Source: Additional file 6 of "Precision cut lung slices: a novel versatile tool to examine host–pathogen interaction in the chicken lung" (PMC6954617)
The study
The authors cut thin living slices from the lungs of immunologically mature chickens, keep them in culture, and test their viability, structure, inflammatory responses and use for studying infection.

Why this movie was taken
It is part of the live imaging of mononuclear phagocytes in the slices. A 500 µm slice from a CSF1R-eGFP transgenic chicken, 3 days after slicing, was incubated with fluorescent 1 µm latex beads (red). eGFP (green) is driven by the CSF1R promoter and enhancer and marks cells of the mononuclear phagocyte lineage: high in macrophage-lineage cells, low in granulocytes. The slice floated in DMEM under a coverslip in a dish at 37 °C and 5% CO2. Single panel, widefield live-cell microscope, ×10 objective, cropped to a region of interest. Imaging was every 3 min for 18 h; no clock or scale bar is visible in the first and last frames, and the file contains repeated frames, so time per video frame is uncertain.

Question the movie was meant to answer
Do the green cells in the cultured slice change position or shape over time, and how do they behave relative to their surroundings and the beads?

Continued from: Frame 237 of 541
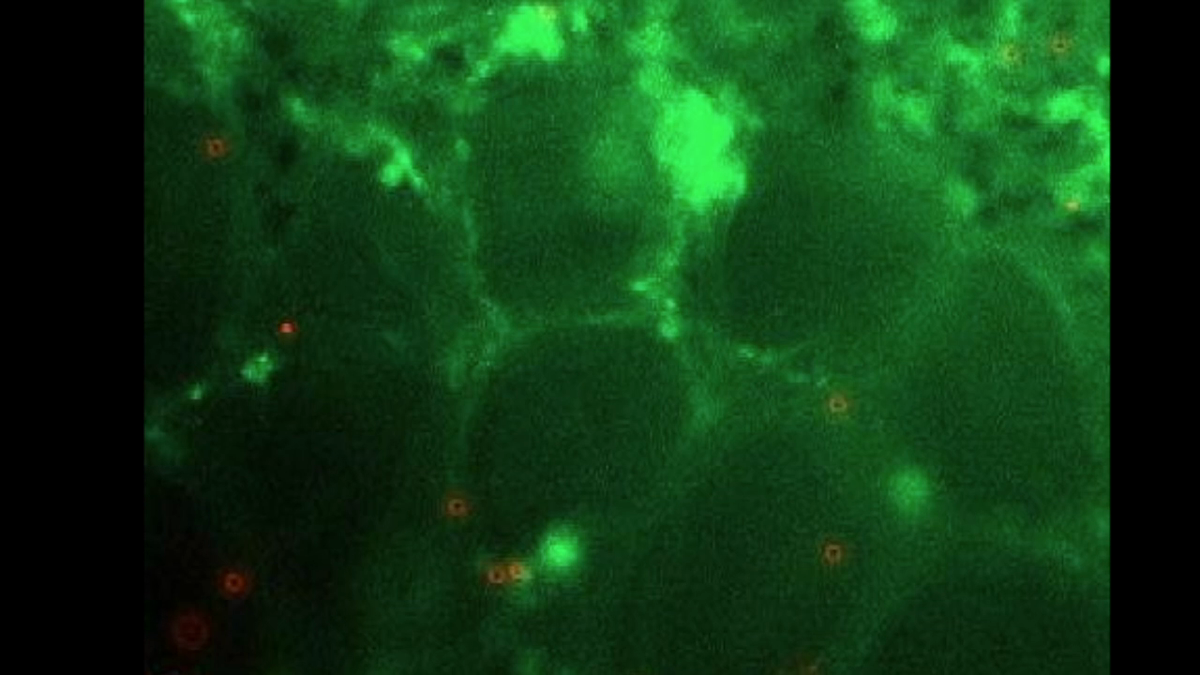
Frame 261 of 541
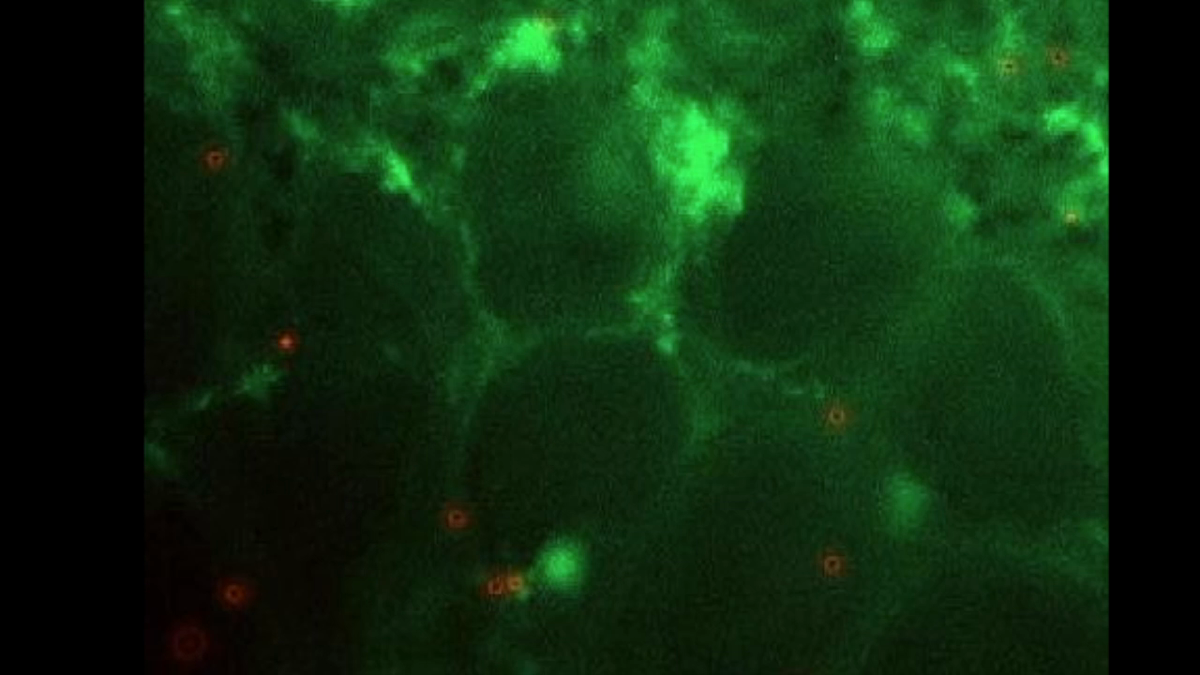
The septal cell near the open left margin continues to relax from its contracted state. Its patch gradually loses its compact core, and its eGFP becomes a fainter, ragged-edged area, while the separate spots farther down the septum blend into a nearly continuous streak. Spreading along the wall, with renewed processes, would explain this and weakens the detachment idea further. However, the final softening coincides with dimming across the field, so defocus could account for part of it. The patch and its bead both sink slightly more than the slice, a sign of local strain rather than crawling.

The farther rounded cell begins to lose its roundness at the very end, becoming about a quarter narrower than it is long after staying near-circular until then. This may be the start of spreading on the wall, although the cell is also blurred.

The nearer rounded cell looks broader but softer-edged, so defocus is likelier than spreading. It and the bead pair mostly ride the drift, with a small eGFP body still against the pair and no sign of uptake. The dense clusters also fade late, along with the haze, so reduced promoter activity cannot be inferred.

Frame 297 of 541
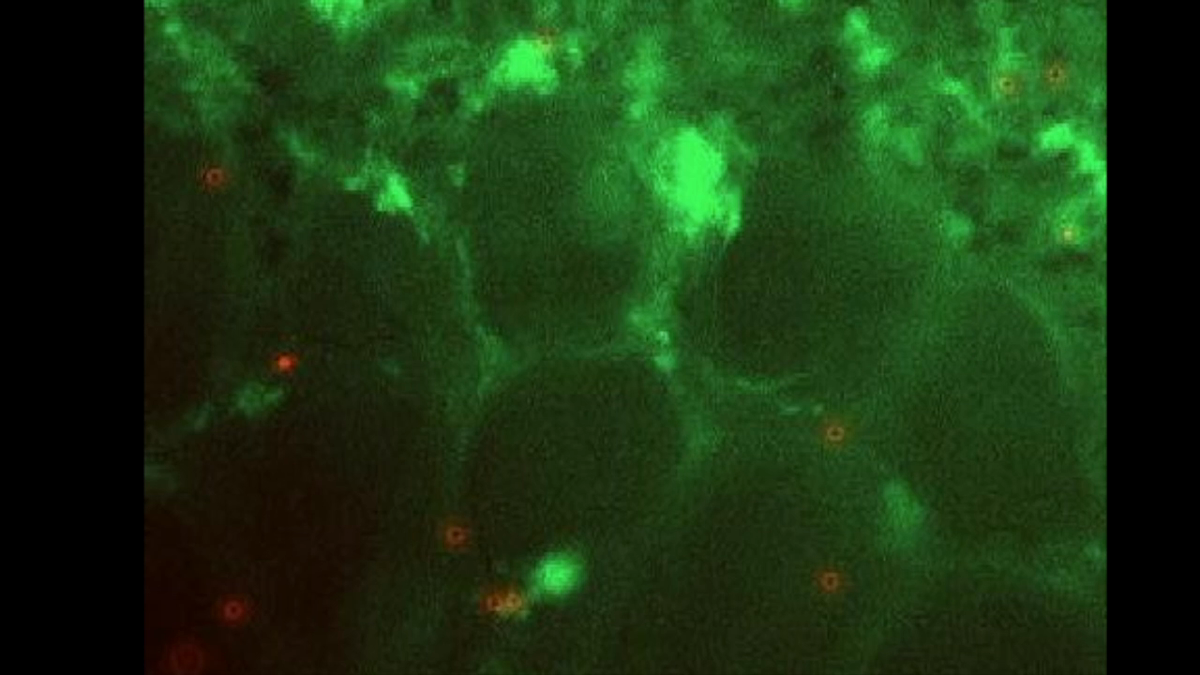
The farther rounded cell now clearly gives up its round shape, which shows that it can reshape rather than only rock in place. It lengthens steadily through the whole interval until it is about half as wide as it is long, tapering toward the septum, and its centre creeps about a sixth of a diameter the same way. Spreading or polarisation on the wall would explain this, though tilt or defocus could also lengthen an outline.

Late on, the nearer rounded cell turns oval, its long axis leaning toward the bead pair, and shifts by about a fifth of its diameter against the drift without getting closer to the beads. A thin eGFP strand runs from it to the small body lying against the pair, so it may touch that body or have extended it. The beads stay outside the rounded cell.

Septal cells keep remodelling without leaving. Near the open left margin, the patch flattens along the wall and the once-continuous streak separates into pieces again. Beyond the central junction, the arm toward the bead resolves late into a fine process and separate spots, the bead moving only with the slice.

Signal and background rise together at the end, so increased promoter activity cannot be inferred.

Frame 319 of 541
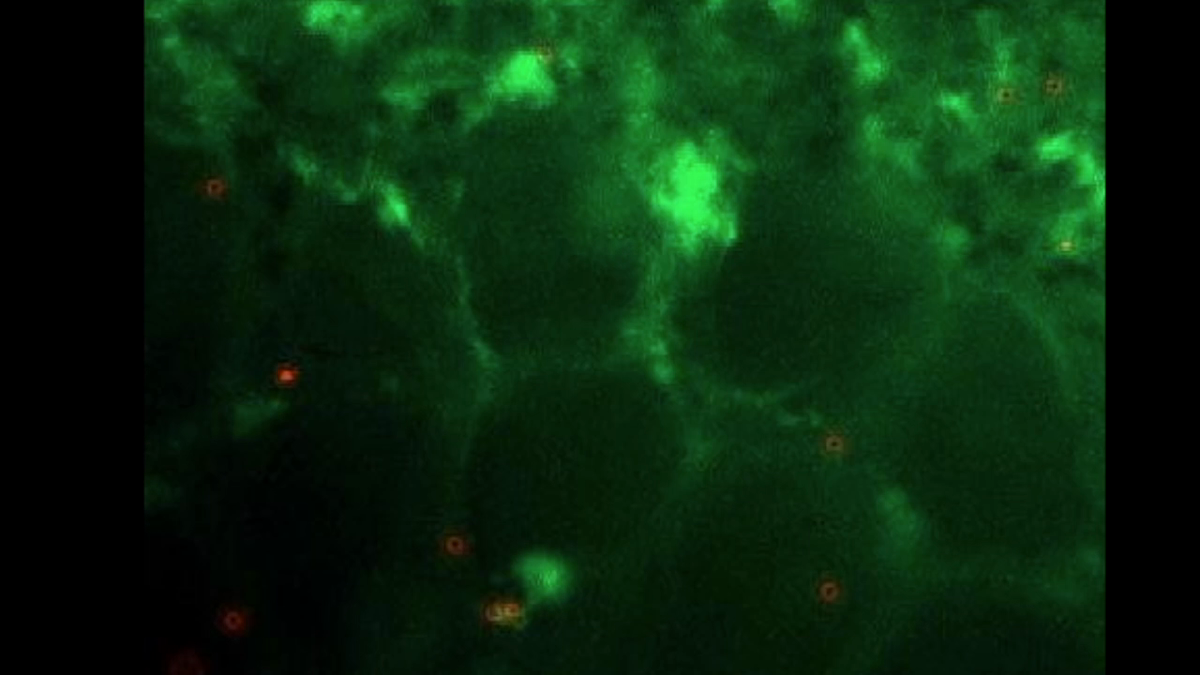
The nearer rounded cell makes one of its larger moves yet. Relative to the drift it shifts by about two-fifths of its diameter, slowly at first and fastest in the last images, swinging partly around the bead pair and ending slightly closer. Its oval outline becomes broader and uneven, with a small bulge on the side it moves toward. Movement with reshaping supports slow crawling more than rocking on a loose attachment, although pivoting on a tether remains possible, and a thin eGFP strand still joins it to the body beside the beads. The beads stay outside it, so uptake is still not shown. The farther rounded cell remains elongated and creeps another sixth of a diameter along the septum.

The upper-septum spindle cell slims from an angular mass back to a longer form, and a nearly continuous line of eGFP now runs from it along the wall on both sides. Renewed extension along the septum is likely, though neighbouring processes coming into focus could contribute. The left-margin patch fades and blurs, and its outlying pieces nearly disappear. Because the haze also falls, neither retraction nor reduced promoter activity can be inferred.

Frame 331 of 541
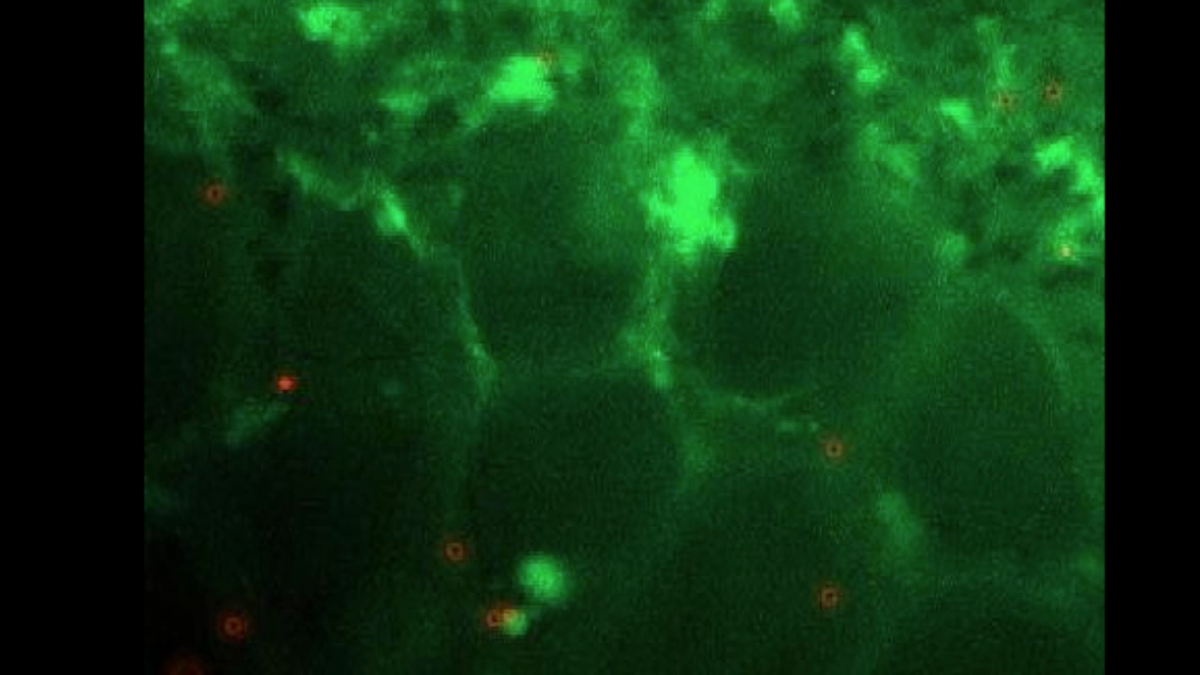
The faint eGFP beside the bead pair now shows itself as a distinct small cell, cell fragment or swollen process. It gathers abruptly, just after mid-interval, into a brighter rounded body at the pair's edge, and keeps that form to the end. A thin eGFP strand links this body to the nearer rounded cell. It could therefore be a second, fainter phagocyte touching that cell, or the tip of a process sent out by the rounded cell itself. One bead stays outside the body, while the other shifts toward its partner and overlaps the body's edge. Contraction around an attached bead would explain this, tilt into focus could also reveal it, and overlap still does not show that either bead is inside.

The nearer rounded cell loses its small bulge and shifts little against the drift. Its protrusion was therefore short-lived, and it has almost stopped moving around the beads.

The left-margin septal patch looks clearer and longer along the wall, so its earlier fading was at least partly defocus. Other septal cells hold their posts. The late field-wide brightening includes the haze, so it does not show increased promoter activity.

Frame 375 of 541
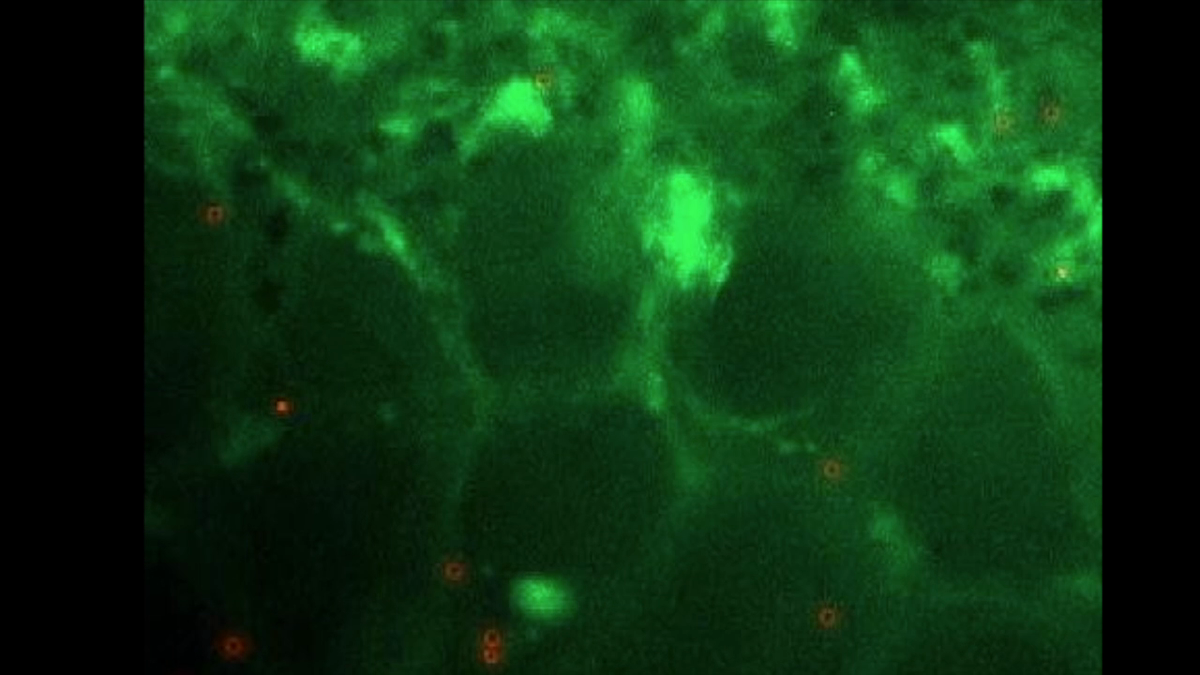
The small eGFP body beside the bead pair loses its compact form, and the beads separate from it visibly. Shortly before mid-interval, one bead keeps its place while its partner swings about a quarter turn, off the body's edge. The body then fades over the later images, leaving a faint stub on the nearer rounded cell where the connecting strand was. The bead that overlapped it was therefore probably on or above the body rather than engulfed. The rounded cell may have withdrawn a process, or a fainter cell may have flattened or left focus; continued pairing also fits two beads stuck together, without a cell holding them.

At the lower edge of the dense central cluster, a cell sends a slender process into the adjoining atrium early in the interval, withdraws it into a blunt edge by about mid-interval, and begins to taper again late. Actin-driven probing from an anchored body fits this cycle.

The nearer rounded cell holds its place but flattens further into an oval at the end. The farther one, still elongated, creeps about a quarter of a diameter along its septum. Other septal cells largely hold their posts.

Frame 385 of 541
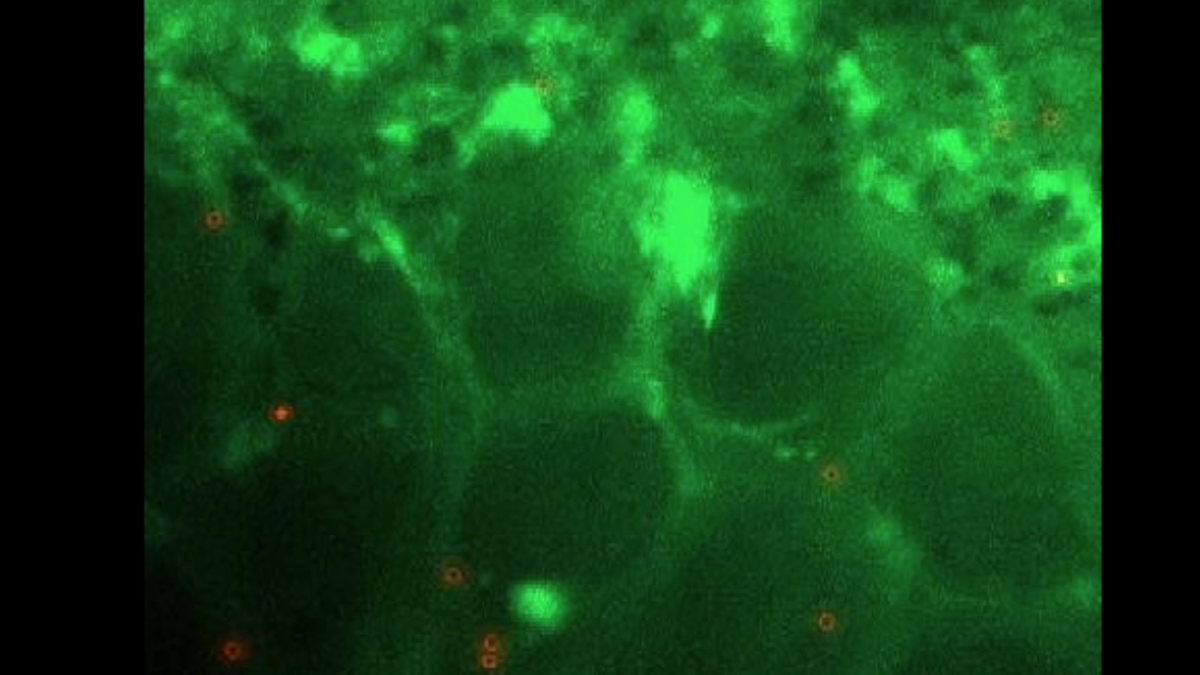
A cell at the lower edge of the dense central cluster again sends a slender process toward the adjoining atrium, or begins to crawl out of the cluster. Its lobe on the atrial side first lengthens, then tapers quickly around mid-interval, and its eGFP gathers into a bright spindle at the far end. The tip advances by almost a rounded-cell diameter beyond the slice drift, then nearly stops while the former lobe thins. Actin-driven extension with cytoplasm flowing forward fits this, and so does a whole elongated cell sliding out. Refocusing alone poorly explains the ordered advance, and no bead lies at the tip, so pursuit of particles is not indicated.

The nearer rounded cell stays flattened, with little change in outline or position, and the bead pair stays outside it. The late brightening includes the background, so it says nothing about promoter activity.

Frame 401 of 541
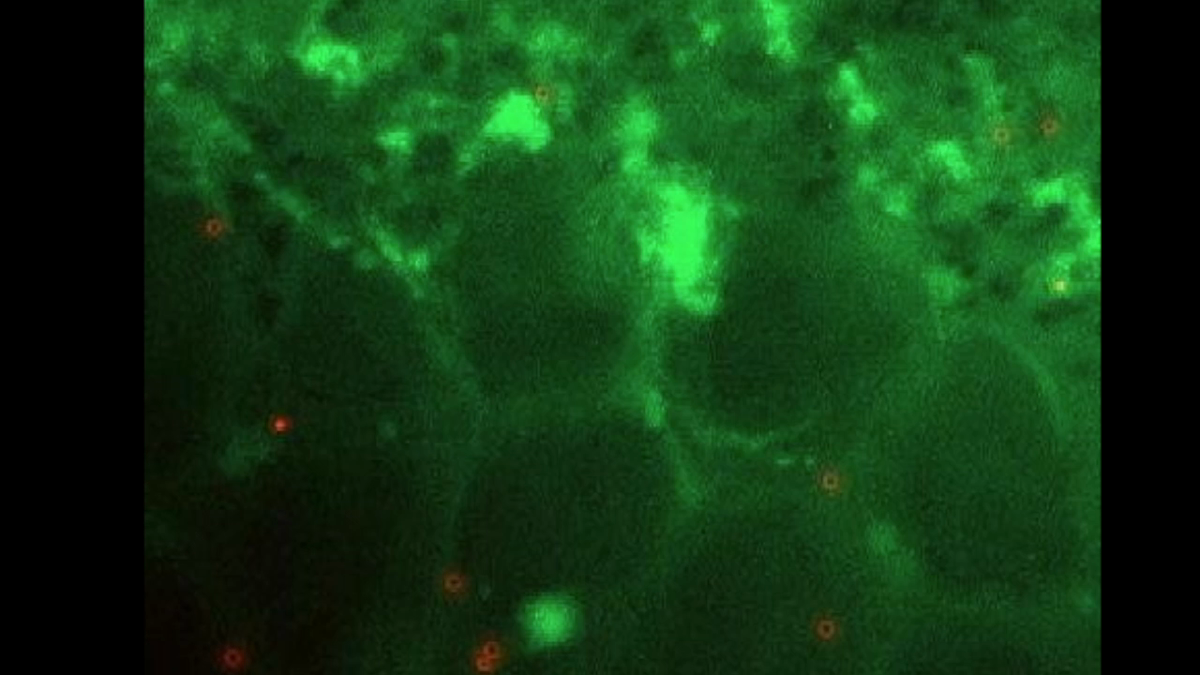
The macrophage-lineage cell at the lower edge of the dense central cluster now probes the atrium in repeated cycles. Its spindle-tipped process is quickly drawn into a smooth, blunt lobe, then re-extends around mid-interval as a thin thread. The thread is replaced by a rounded knob, which for one image lies apart from the cluster across a dark gap and is then pulled back against it by the end. Actin-driven protrusion alternating with myosin-driven retraction fits this, although a flexible process swinging through focus could contribute. A cell that briefly almost leaves the cluster and returns would look the same.

The upper-septum spindle cell also remodels: from mid-interval it forms a short, angled side arm with a bright spot at its bend, and the spot persists while the cell stays on its wall. Branching is likely, though a neighbouring process could have come into focus.

The nearer rounded cell shifts about two-fifths of its diameter beyond the drift and becomes round again, moving around the bead pair rather than toward it. The pair tilts slightly but remains outside, so there is still no sign of uptake.

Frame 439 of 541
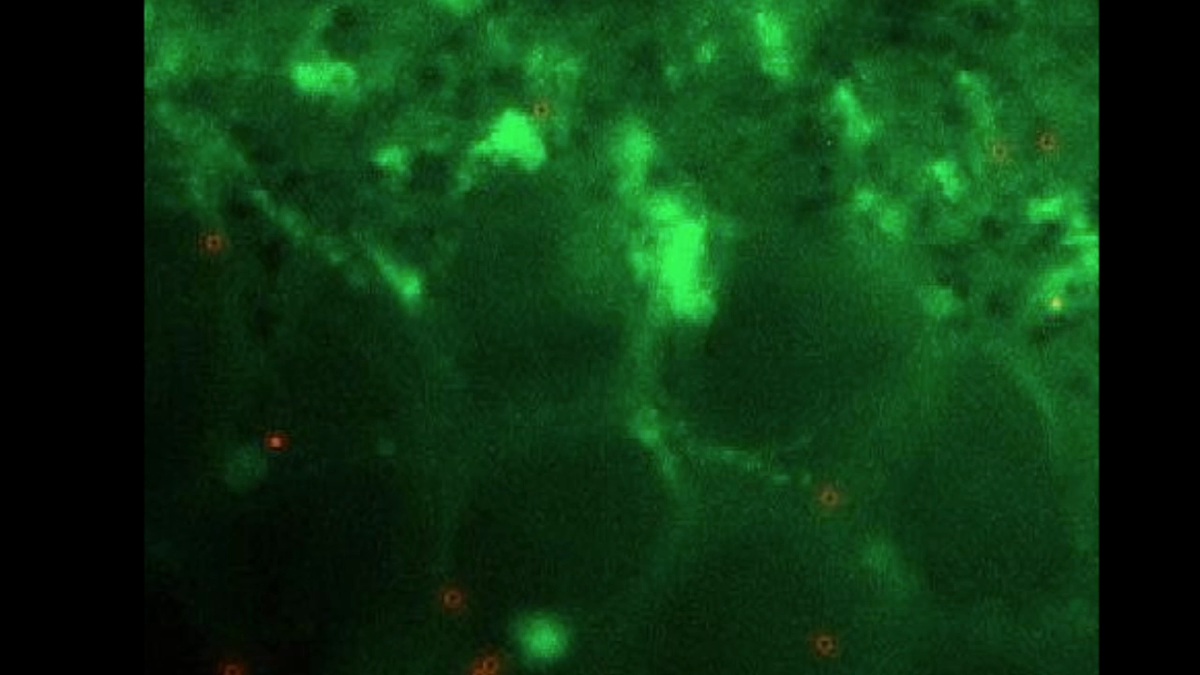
The upper-septum spindle cell reverses much of its recent branching. Its angled side arm loses definition after mid-interval, and eGFP gathers into a single bright bulge at the lower end of a straighter body that lies along the wall. Retraction of the arm, with cytoplasm flowing into the body, would explain this, so the branch I described last time was probably short-lived. Softer focus late on could hide a remnant.

The lower lobe of the dense central cluster keeps alternating between blunt and tapered. Near the end a tongue reaches about a rounded-cell diameter into the atrium in one image and is back as a short foot in the next, so the probing is brisk but leaves little net advance. Near the open left margin, the elongated patch becomes rounder from mid-interval, through contraction or defocus.

The nearer rounded cell creeps about a sixth of its diameter, partly toward the bead pair, staying round. The pair is now reaching the edge of the view, so later contact or uptake may be missed. Beyond the central junction, the arm's tip and its bead only follow the drift, so no bead is being drawn in.

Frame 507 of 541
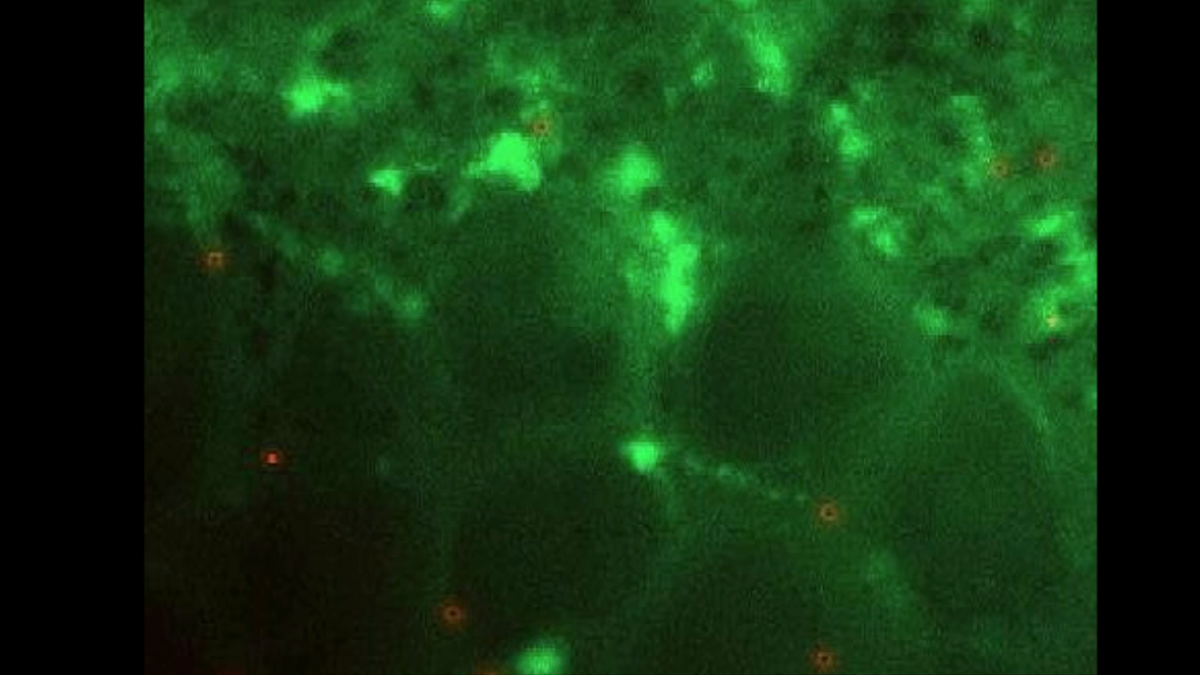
A macrophage-lineage cell now leaves the dense central cluster, crosses the atrium and reaches the septal junction below, the clearest travel in the movie. The cluster's atrial foot extends early, pulls free and leaves a narrower lower end. The freed body can be followed in every successive image: it moves out to more than two rounded-cell diameters, turns back, lengthens beside the septum, slides down it and arrives at the junction, where a bright compact body builds over several images and persists. The path totals about ten diameters, up to roughly one per image. A reversal, with rounding and elongation on the way, fits active crawling on the atrial wall better than fluid, while nearby beads stay still. In other work, avian lung phagocytes move out of the tissue onto the respiratory surface when challenged [PMC4910195]. No bead lies on its route. The resident junction cell still lies beneath it, so the two cannot be separated while they overlap.

The left-margin septal patch fades to a trace while its bead stays sharp, so that cell flattened, left focus or moved off. The upper-septum spindle cell breaks into fainter spots. The farther rounded cell remains, dim and elongated, on its septum. The bead pair is leaving the view, and a loose bead comes and goes at the far lower edge.

